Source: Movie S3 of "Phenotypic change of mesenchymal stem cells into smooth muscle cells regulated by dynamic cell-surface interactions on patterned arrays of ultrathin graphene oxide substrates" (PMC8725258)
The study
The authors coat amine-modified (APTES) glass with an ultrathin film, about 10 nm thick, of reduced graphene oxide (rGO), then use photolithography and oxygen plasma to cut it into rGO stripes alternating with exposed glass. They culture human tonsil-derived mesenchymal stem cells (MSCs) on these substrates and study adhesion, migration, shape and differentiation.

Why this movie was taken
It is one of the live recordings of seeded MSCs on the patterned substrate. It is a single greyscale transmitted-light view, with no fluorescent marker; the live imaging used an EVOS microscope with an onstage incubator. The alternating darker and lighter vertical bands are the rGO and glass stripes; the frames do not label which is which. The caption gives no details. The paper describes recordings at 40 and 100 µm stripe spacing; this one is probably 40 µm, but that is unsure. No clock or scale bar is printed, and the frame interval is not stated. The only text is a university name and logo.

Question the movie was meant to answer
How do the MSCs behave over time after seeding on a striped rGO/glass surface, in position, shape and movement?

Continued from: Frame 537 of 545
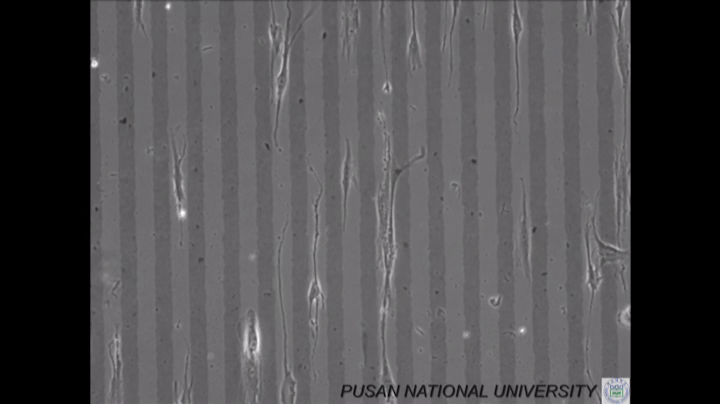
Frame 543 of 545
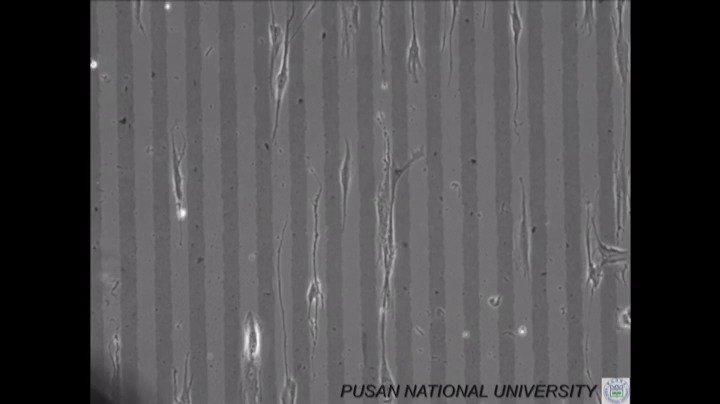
The stem cells are keeping their stripe-aligned shapes while the bridge across a darker band from the central column still holds. The branch still bends at the dark speck and remains attached at its far end on the neighbouring lighter band, where it changes from a thin hook to a broader, more ragged tip. Actin-driven spreading at a new adhesion probably explains this, although it has yet to pull the cell body over. The far-right bridge also persists between its anchors, so both crossings are more than momentary probing.

Small retractions continue elsewhere. At the lower left, a cell gradually draws in its thin upper process, and the long process below the far-right cell becomes fainter, perhaps thinning. The process from above still stops short of the column's upper end, so no contact is formed there. Most spindles and the bright pair barely change, with bodies still on lighter bands. Over this short interval, the lighter bands continue to set the main axis, with occasional crossings.

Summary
No time scale is given, so times are frame numbers; the file holds each of about 200 distinct images for two to four frames. Guidance here probably arises from a balance: actin pushes the stem cells' edges out, integrin adhesions hold better on one material, and actomyosin draws in what is not held. In frames 1–25 most cells were round and drifted or rolled across borders, with short-lived blebs or protrusions. One flattened cell crawled across several stripes (frames 23–47) and later left the view. Spreading along lighter bands began around frames 77–107, in the once-fringed right-hand cell and in the large upper-left cell, which formed a sheet about one band wide with concave sides. Both later collapsed, so adhesion remained reversible. By frames 137–265 most spread cells had become spindles or forked shapes along lighter bands, some end to end. From 265 to 469, cells moved both ways along the bands by extending tips, releasing rears in abrupt slips and sliding bodies. In frames 469–543, a few processes bridged darker bands, while most bodies stayed on lighter ones. No division was confirmed.

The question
The movie answers this partly. Behaviour over time is clear: scattered round cells (frames 1, 23) spread and polarise (107), then lie mainly on lighter bands as aligned spindles (265, 543) and travel along them. Lighter bands cover about 54% of the surface. Their share of the cells' bright edge signal rose from 40% at frame 1 to 75% at 107 and 85% at 263, then stayed near 82%, so the preference develops after attachment. Guidance is strong but not absolute, as the early crawler (23–47) and late bridges (537–543) show. Another unlabelled recording from the study also shows a cell filling a lighter band and stopping at both borders. Which material they prefer is not shown. If the darker bands are rGO, which absorbs light, the cells favour glass; this assignment is a guess. In other work, fibroblasts preferred unreduced graphene oxide patterns to glass (PMC6189709), so the result cannot be assumed either way. The movie also cannot separate chemistry from adsorbed protein or a slight step at the edge, has no unpatterned control, and gives no speeds, because scale and interval are missing.

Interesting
First, the early crawler crossed stripes freely, over more than three stripe pairs in 22 frames, before others aligned. Guidance may develop as proteins or cell-made matrix accumulate, or this cell may be of another kind. Confidence is low, from one cell. Seed cells on fresh and pre-conditioned patterns, and stain fibronectin.

Second, the body of the spindle beside the bright pair slid down its band while its upper tip barely moved, stretching a long process (frames 401–537). Tip adhesions may turn over slowly while actomyosin moves the body. The motion is clear; the mechanism is a guess. Image labelled paxillin and actin, and inhibit myosin II.

Third, processes bridged darker bands late, and two held (frames 537–543). Long processes may span weakly adhesive ground and anchor beyond it, or matrix may have made that ground more adhesive. The central branch bends at a fixed speck on the darker band, which may have been its foothold. Confidence that they crossed is high, but low on the cause. Vary stripe width, map adhesions under bridges by TIRF on glass or confocal imaging, and reseed cells on decellularised patterns.

